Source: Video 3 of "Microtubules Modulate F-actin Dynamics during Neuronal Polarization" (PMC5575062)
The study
The authors film cultured rodent neurons as they break symmetry and start to form an axon, and ask whether and how microtubules and filamentous actin (F-actin) influence each other. They focus on Drebrin, a protein that binds F-actin and also the microtubule plus-end protein EB3.

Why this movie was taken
It follows Drebrin and F-actin together in one living rat hippocampal neuron at early stage 3, when one of the neurites is starting to become the axon. The cell was transfected before plating with Drebrin-YFP (overexpressed Drebrin) and Lifeact-RFP (labels F-actin), and filmed about 24 h after plating. Single merged panel: Drebrin-YFP appears green and Lifeact-RFP red (colours inferred from the fluorophore names), so overlap looks yellow to orange. Epi-fluorescence, 60x objective, one image every 2 s for 5 min (151 frames). No drug treatment is mentioned. No clock; no scale bar is seen in the frames supplied.

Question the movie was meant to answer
How is Drebrin distributed among the growth cones of this neuron, and how does that relate to F-actin movement in each of them?

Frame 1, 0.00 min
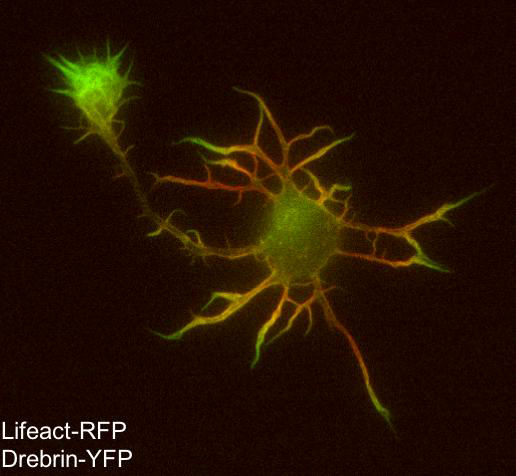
This rat hippocampal neuron is breaking symmetry: one neurite, probably the future axon, has outgrown its siblings and ends in a broad, fan-shaped growth cone bristling with filopodia, while the other processes stay shorter, branched and narrow-tipped. In growth cones generally, actin assembles at the leading edge and flows rearward, driven by polymerization and myosin II. This dense, moving network tends to hold microtubules back, so looser or locally reorganized actin could let them advance and favour axon growth. Drebrin binds along actin filaments and contacts EB3 on growing microtubule ends, so it could help guide microtubules into actin bundles; microtubules are unlabelled here.

Drebrin is already unevenly distributed. The large growth cone holds by far the strongest Drebrin-YFP signal, in its body and filopodia, whereas its shaft is dim. Several minor neurites also have Drebrin-rich tips, but their shafts are relatively richer in Lifeact-RFP, so the bias is quantitative rather than all-or-none. The big cone's greater thickness or area may add to its brightness, and overexpression may broaden Drebrin's range. Diffuse signal over the soma probably reflects its thickness and soluble protein. The coming frames will test whether F-actin moves differently where Drebrin is concentrated.

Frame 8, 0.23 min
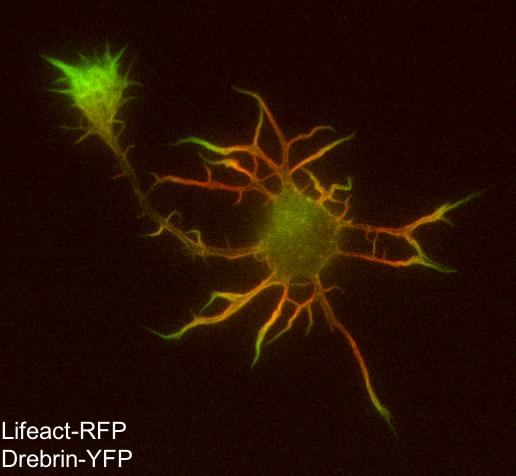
The neuron is remodelling the actin-rich tips of several processes while its overall polarity holds steady. In these 14 s the large growth cone keeps its fan shape and its Drebrin excess, but filopodia on its outer flank draw together into a broader, Drebrin-rich wedge, whose leading spike lengthens slightly. Lateral zippering of actin bundles, or a membrane veil filling in between them, could do this. Inside the cone, fine Lifeact and Drebrin features already slide rearward together, at roughly a fifth of a soma diameter per minute, so the outline is holding over a moving network.

Minor neurites are active too: one fork of the branched neurite opposite the future axon pushes out a thin, Drebrin-positive tip, while a short process beside the soma bends its Drebrin-rich end into a hook. Tip extension probably reflects actin polymerization outpacing rearward flow, and bending suggests contractile or adhesive forces. Drebrin therefore marks moving tips in both classes of neurite, so motility alone does not set the future axon apart. The shafts look slightly richer in Lifeact, but Lifeact brightens and YFP dims across the whole neuron, so this is not a local change.

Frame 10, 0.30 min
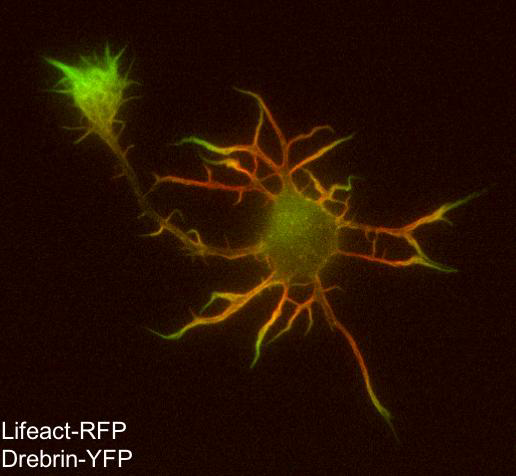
Over these 4 s the neuron mostly holds its shape, and actin remodelling is confined to fine protrusions while the Drebrin gradient persists. In the large growth cone, the wedge on the outer flank stays consolidated and Drebrin-rich, but its leading spike has pulled back very slightly, so the earlier lengthening was not sustained. A filopodium retreats when rearward flow and depolymerization outpace assembly at its tip, though so small a change could also be a faint tip dropping out of focus.

The clearest change is in the short process beside the soma: its Drebrin-rich hook stays bent, but a thin extension now runs outward from the hook's end, giving the process a stepped shape. New assembly at the tip could add it, or a faint filopodium may simply have swung into focus. A filopodium of a Lifeact-rich minor neurite appears to reach the future axon's shaft, but overlap alone does not prove contact. None of these tip movements yet gives a flow rate to compare between growth cones.

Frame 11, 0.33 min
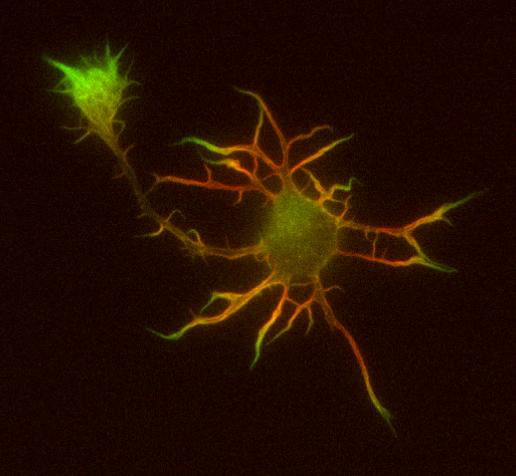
The neuron is essentially unchanged over these 2 s. The future axon's growth cone keeps its fan, its consolidated wedge and its Drebrin excess, and the Drebrin-rich tips of the minor neurites stay in place. The short process beside the soma keeps its stepped bend, and only its thin outermost extension dips slightly. A side filopodium on the axon shaft may reach a little further out. Both shifts are too small to count as clear growth or retraction.

This stillness does not mean the actin is static. In other growth cones, F-actin typically flows rearward at a few micrometres per minute, or roughly 0.1-0.2 µm in 2 s, which would be hard to see here. Filaments can turn over while the outline holds, if assembly at the edge balances that flow. The persistent Drebrin gradient fits steady binding or exchange along actin, but two frames cannot distinguish these.

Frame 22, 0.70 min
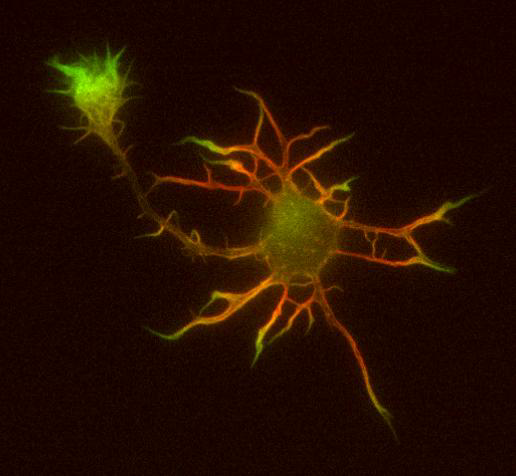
The future axon's growth cone is drawing actin back from its front while some protrusions fold, and the neuron's polarity and Drebrin bias hold. Between the outer wedge and the inner filopodia, the Drebrin-rich veil thins and leaves a notch, as Lifeact and Drebrin features move rearward together through the cone. They travel at about a fifth of a soma diameter per minute near the front and about half that near the neck, and such slowing toward the centre is known from other growth cones [PMC3281045]. The wedge's leading spike first curves, then kinks into a blunter, still Drebrin-rich tip. Flow pulling on a bundle whose tip has stalled or stayed adhered could buckle it this way; loss of adhesion is an alternative.

In the short process beside the soma, the stepped end compacts over about 20 s into a Drebrin-rich tuft that keeps one fine outward prong, probably by folding and bundling of actin. The longest minor neurite extends its fine tip slightly. Minor tips thus remain active with less total Drebrin.

Puncta now seen on the soma, perhaps cortical actin, more likely reflect a small focus shift than new assembly.

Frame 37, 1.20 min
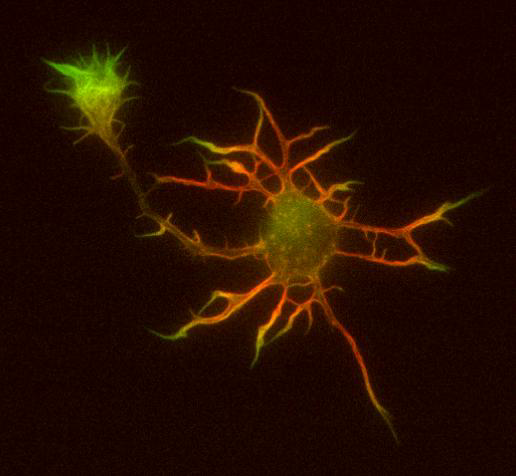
The future axon's growth cone keeps treadmilling its actin while its outer spike grows back. As the notch at the front deepens, a transverse band rich in Drebrin and Lifeact travels rearward through the cone's body, fast at first and more slowly toward the neck. Because both probes move together, Drebrin is probably carried on the flowing filaments rather than marking a fixed site. Over the same 20-30 s the kinked outer wedge straightens into a sharp, Drebrin-rich spike reaching slightly beyond its earlier position, probably because assembly again outpaced rearward flow or a strained bundle was released.

Along the axon shaft, two looped filopodia shorten into small spikes, consistent with loss of adhesion and actin disassembly. The tuft beside the soma opens into a longer, finer tip, whereas the lower fork opposite the axon pulls back slightly and becomes stubbier. Minor neurites thus differ in behaviour despite sharing Drebrin-rich tips.

Drebrin-YFP falls relative to Lifeact throughout the neuron, because Lifeact brightens while YFP dims. A probe or focus effect is therefore likelier than Drebrin leaving the axon.

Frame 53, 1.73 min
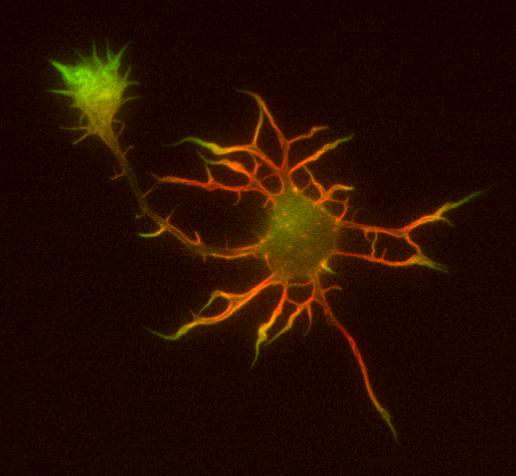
The soma is putting out short-lived actin spikes at its edge. The first stands at the base of the future axon from the start of this interval, is tallest at about 1.4 min, then bends against the soma and merges with its edge by 1.73 min. A second appears between the branched neurite opposite the axon and the longest minor neurite: a faint bump by about 1.47 min becomes over the next 15 s a bright, pointed spike carrying both Lifeact and Drebrin. Local actin nucleation and bundling in the cortex could produce these, with Drebrin binding as filaments form; a ruffle moving into focus from the upper soma surface is the main alternative.

Elsewhere, the growth cone's outer spike pulls back and its wedge becomes blunter, so the re-extension was again short-lived. The process beside the soma also retracts, losing its fine Drebrin-rich prongs and ending as a smoother, Lifeact-rich hook. This suggests that Drebrin-rich actin at a minor tip can be lost within tens of seconds, while the large cone stays Drebrin-rich despite repeated spike turnover. The lower fork's blunt tip narrows to a finer point. Overall polarity is unchanged.

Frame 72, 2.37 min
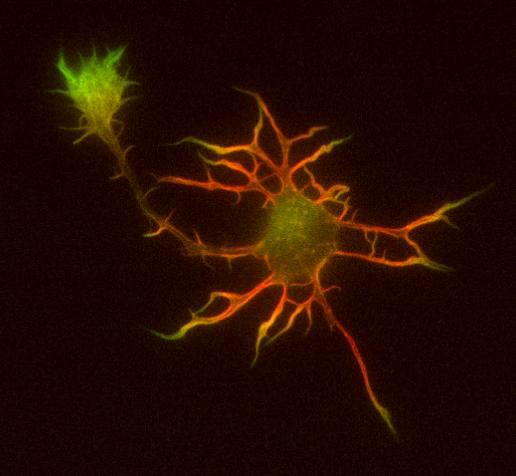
The soma did not keep its new spike as an independent protrusion. Within about 6-12 s it swept against the cell edge and merged into a curved actin band running into the base of the longest minor neurite, later thinner and more Lifeact-rich. The spike at the axon base had ended the same way, so spikes folding into cortical actin fit better than starting neurites, perhaps through lateral zippering or myosin contraction.

In the future axon's growth cone, the outer wedge narrows into a Drebrin-rich spike, then swings forward after about 2.1 min, making the fan narrower. Pivoting of a bundle whose tip has detached could explain this. Rearward actin flow continues beneath, in both Lifeact and Drebrin. A filopodium on the axon shaft curls, shortens and loses part of its Drebrin excess at the end, while finer ones emerge nearer the soma.

The process beside the soma doubles back into a loop, whereas both forks of the branched neurite extend slightly. Minor tips therefore still grow, while the large cone keeps its Drebrin excess despite reshaping.

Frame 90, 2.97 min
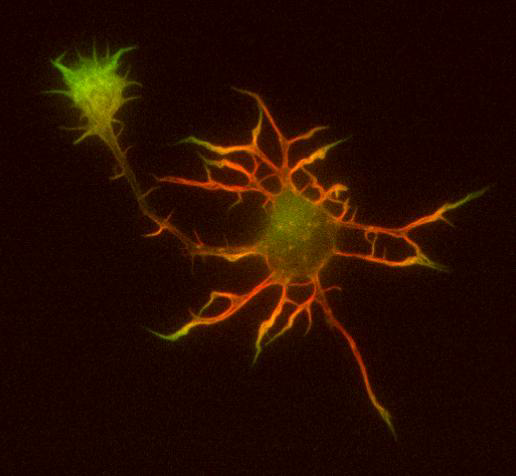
The neuron is building a new actin-rich patch on the future axon's shaft, close to the soma. A filopodium there first lengthens, to about 2.57 min, and from about 2.63 min a small bulge appears at its base on the side toward the soma. At about 2.73-2.80 min the filopodium bends over and folds into this bulge, and by 2.83 min the two form a wedge carrying both Lifeact and Drebrin, which then broadens and flattens along the shaft. Because the bulge began while the filopodium still stood, probably both local actin nucleation and the folded bundle supply its filaments. In other neurons such patches can seed filopodia or branches; this one barely advances, so calling it an actin wave would be premature.

In the large growth cone, mostly after 2.77 min, the soma-facing spike bends outward, while the outer spike kinks and a new outward point forms at the bend, reversing the recent narrowing. Both stay Drebrin-rich. Both forks of the branched neurite shorten slightly, while a filopodium between them curls into a loop. The longest minor neurite holds steady. Drebrin-rich tips thus keep reshaping without altering the neuron's polarity.

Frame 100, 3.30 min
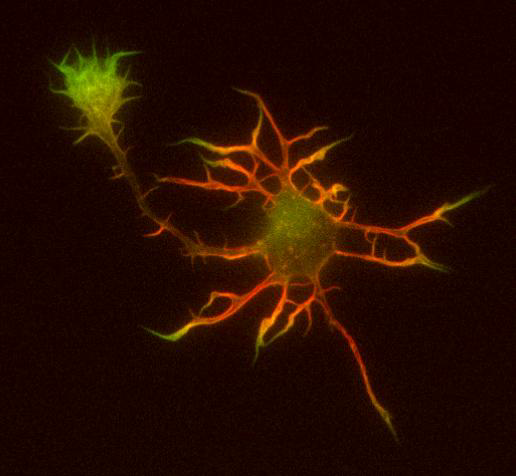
The actin patch on the future axon's shaft is flattening rather than becoming a branch. By about 3.13 min the wedge near the soma has sunk into a low band along the shaft, with no protrusion left behind. Its F-actin is not lost, since Lifeact in the band stays about as bright as at 2.97 min, while Drebrin declines after about 3.1 min. The filaments were therefore probably folded or zippered into the shaft cortex, with Drebrin leaving first. The patch did not move toward the growth cone, which weakens the idea of a travelling wave. Slightly farther out, the shaft bears several short, mostly Lifeact-rich spikes, so small-scale actin assembly probably continues there.

In the large growth cone, the spike on the soma-facing flank swings further outward and lengthens slightly, while a side filopodium on the opposite flank curls and shortens. Both remodelling flanks stay Drebrin-rich, and rearward flow continues in the cone's body. Most minor neurites hold their length, and their Drebrin stays concentrated at the tips. The polarity is unaffected by this local turnover.

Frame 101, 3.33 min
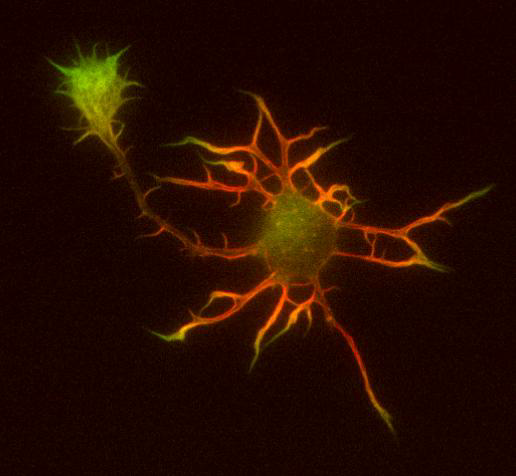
The neuron probably does not change here at all: this frame appears to be out of place in the recording. The large growth cone's spikes, the knot beside the soma, the axon-shaft filopodia and the processes below the soma all differ at once from 2 s earlier. Unconnected actin structures would not rearrange together this fast, and the arrangement matches no earlier moment. I therefore read no extension, retraction, loop opening or actin redistribution from this step, and no speeds.

One thing survives whichever moment the image belongs to: the future axon's growth cone still carries the strongest Drebrin signal, and minor neurites carry theirs mainly at the tips. The polarity and Drebrin bias therefore hold across both arrangements.

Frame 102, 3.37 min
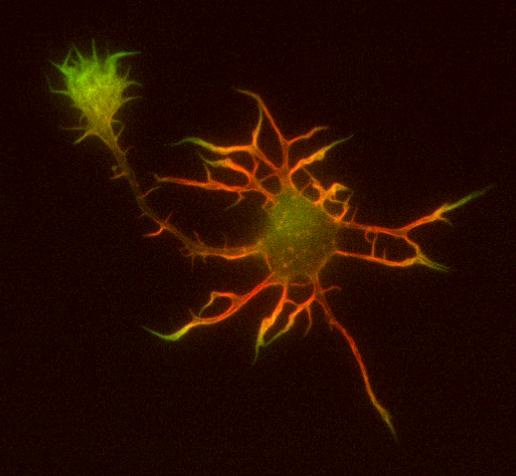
The neuron continues from its 3.30 min arrangement, so nothing seen at 3.33 min was a real event. The growth cone's soma-facing spike is long and bent outward, the process beside the soma is a compact knot, and the short process below the soma keeps its swelling, all as 4 s earlier. Independent filaments would hardly reverse in unison, so that single image does not belong at this point in the recording.

Across these 4 s the neuron barely changes. The flattened actin band remains on the axon shaft near the soma, with a faint upright filopodium above it that was already present at 3.30 min. Drebrin stays enriched in the large growth cone and at minor tips, so the main polarity reading stands.

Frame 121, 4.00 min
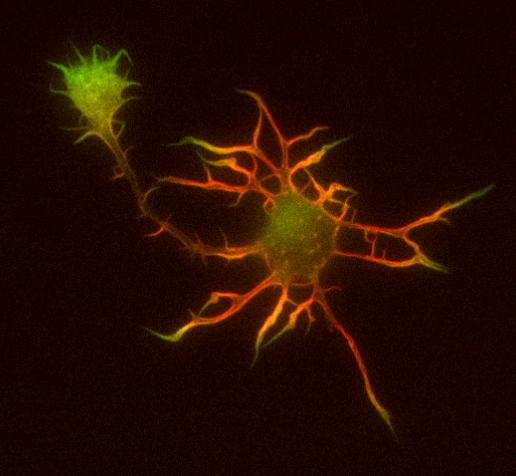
The future axon's growth cone is folding back its leading filopodia, while the neuron keeps its polarity and Drebrin bias. The soma-facing spike, long and bent outward until about 3.67 min, curls into a hook by 3.9 min, and a neighbouring filopodium arches into a loop. Beneath them the cone's outline holds, but Lifeact and Drebrin features keep sliding rearward together, at about a fifth of a soma diameter per minute near the front. This flow pulling on bundles with stalled tips could buckle them; loss of adhesion is an alternative. Both structures stay Drebrin-rich, so bundles reshape without losing Drebrin.

Minor processes reorganize more gradually. The knot beside the soma sends out a thin prong that comes to meet the tip of the neighbouring short process. A short process below the soma loses its swelling and becomes slender while its neighbour thickens, perhaps as actin redistributes along them. A thin, upright filopodium also rises from the axon shaft near the former patch.

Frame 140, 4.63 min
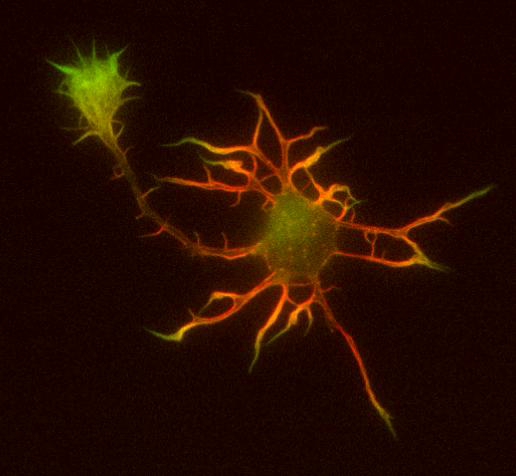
The future axon's growth cone clears its folded filopodia and re-forms straight ones, again reshaping its edge without advancing much. The arched loop disappears by about 4.33 min. The soma-facing hook narrows but persists until about 4.4 min, becomes a blunt, upright spike by about 4.47 min, then sharpens into a short, forward-pointing one by 4.63 min. The buckled bundles were probably drawn back into the cone by the continuing rearward flow or partly disassembled, after which assembly restored a straight tip. The opposite flank's spike lengthens and becomes more prominent, and all these tips stay Drebrin-rich.

Beside the soma, the knot's prong bends down and, with the neighbouring short process, closes a loop by about 4.33 min; a fine Drebrin-rich tip then extends beyond it, so this minor process still assembles actin. The slender process below the soma also extends slightly, and the upright filopodium on the axon shaft persists.

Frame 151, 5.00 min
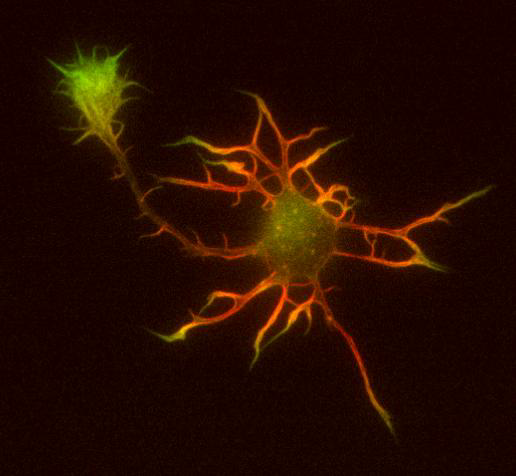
The future axon's growth cone keeps bending and extending individual filopodia without advancing, and the neuron ends the recording with its polarity intact. From about 4.87 min a filopodium at the leading edge arches into a loop, much like the earlier one, probably as rearward flow pulls on a bundle with a stalled tip. A filopodium on the soma-facing side meanwhile lengthens into a thin tip, so assembly and buckling go on side by side in Drebrin-rich actin. The 4.87 min image is identical to the one at 3.33 min, which was therefore a misplaced copy of it.

Among the minor processes, the fine tip beside the soma shortens as its loop tightens, while below the soma one Drebrin-rich tip lengthens toward its neighbour; contact is not proven.

Over 5 min, the large cone stays richest in Drebrin while minor neurites carry it mainly at their tips. Actin flows rearward in both, but faster in the large cone: about 0.19 soma diameters per minute near the front against about 0.12 just behind minor tips, and about 0.14 against 0.08 further back. High Drebrin thus goes with faster flow here, not slower.

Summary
This stage 3 neuron had already broken symmetry: one long neurite, probably the future axon, ended in a broad growth cone, while its siblings stayed shorter and narrower. F-actin assembles at protruding edges, and flow and disassembly remove it. Drebrin binds these filaments and, through EB3, could help guide microtubules into them; neither EB3 nor microtubules are labelled here.

Polarity held for 5 min over a moving network. In the large cone, Lifeact and Drebrin features slid rearward together throughout, clearest as a transverse band between 0.70 and 1.20 min. The cone's outer wedge formed by 0.23 min, folded by 0.70, re-extended by 1.20 and blunted by 1.73; its spikes bent outward from about 2.77 min, and filopodia hooked or looped at 3.9 and 4.87 min, yet the cone barely advanced, so assembly roughly balanced removal. Two soma spikes, one at the axon base, folded into the cortex between 1.4 and 1.9 min. From about 2.63 min an actin patch formed on the axon shaft and flattened without making a branch. Minor tips extended, retracted and curled throughout. The 3.33 min image is a misplaced copy of the one at 4.87 min.

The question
The movie answers this largely, for one cell. The future axon's large growth cone has the strongest Drebrin signal from 0.00 to 5.00 min, while minor neurites carry less, concentrated at their tips and with Lifeact-rich shafts. The bias is graded, and the cone's size and thickness may add to it.

F-actin flows rearward in both classes of tip, and faster in the Drebrin-rich cone: about 0.19 soma diameters per minute near its front against about 0.12 just behind minor tips, and about 0.14 against 0.08 further back. The difference held in every minute and in both channels. Among the minor tips, however, more Drebrin did not mean faster flow. Thin minor tips give noisier readings, retracting tips can mimic flow, and there is no scale bar. Drebrin enrichment thus goes with faster actin treadmilling in this neuron. Whether Drebrin drives the flow, is recruited by it, or simply follows the larger cone cannot be tested in one unperturbed cell.

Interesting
First, Drebrin relative to Lifeact rises toward the large cone's front and filopodia, while its neck is Lifeact-richer, although both move rearward together. Drebrin may favour newly assembled filaments and come off as they age, but overexpression, soluble protein or competition between the two probes could contribute. I am confident of the pattern, not its cause. Endogenous Drebrin staining with phalloidin and a volume marker would test it.

Second, Drebrin-rich filopodia repeatedly fold, loop and straighten. Flow pulling on adhered or stalled bundles could buckle them. In other rat hippocampal growth cones, filopodia bend where cofilin-decorated actin meets the stiffer, fascin-linked tip [PMC9068697], so local softening is an alternative. The shape changes are clear; the mechanism is a guess. Mild myosin II inhibition, a cofilin or adhesion marker and Drebrin knockdown could separate force from bundle stiffness.

Third, the axon-shaft patch began as a bulge beside a filopodium that then folded into it. Its bulge and much of its added Drebrin were gone within a minute, but its Lifeact stayed as a band along the shaft beyond 4 min. It may be an abortive branch site that microtubules failed to enter; I am confident of the patch and unsure of this meaning. Arp2/3 inhibition and simultaneous EB3 imaging would test it.

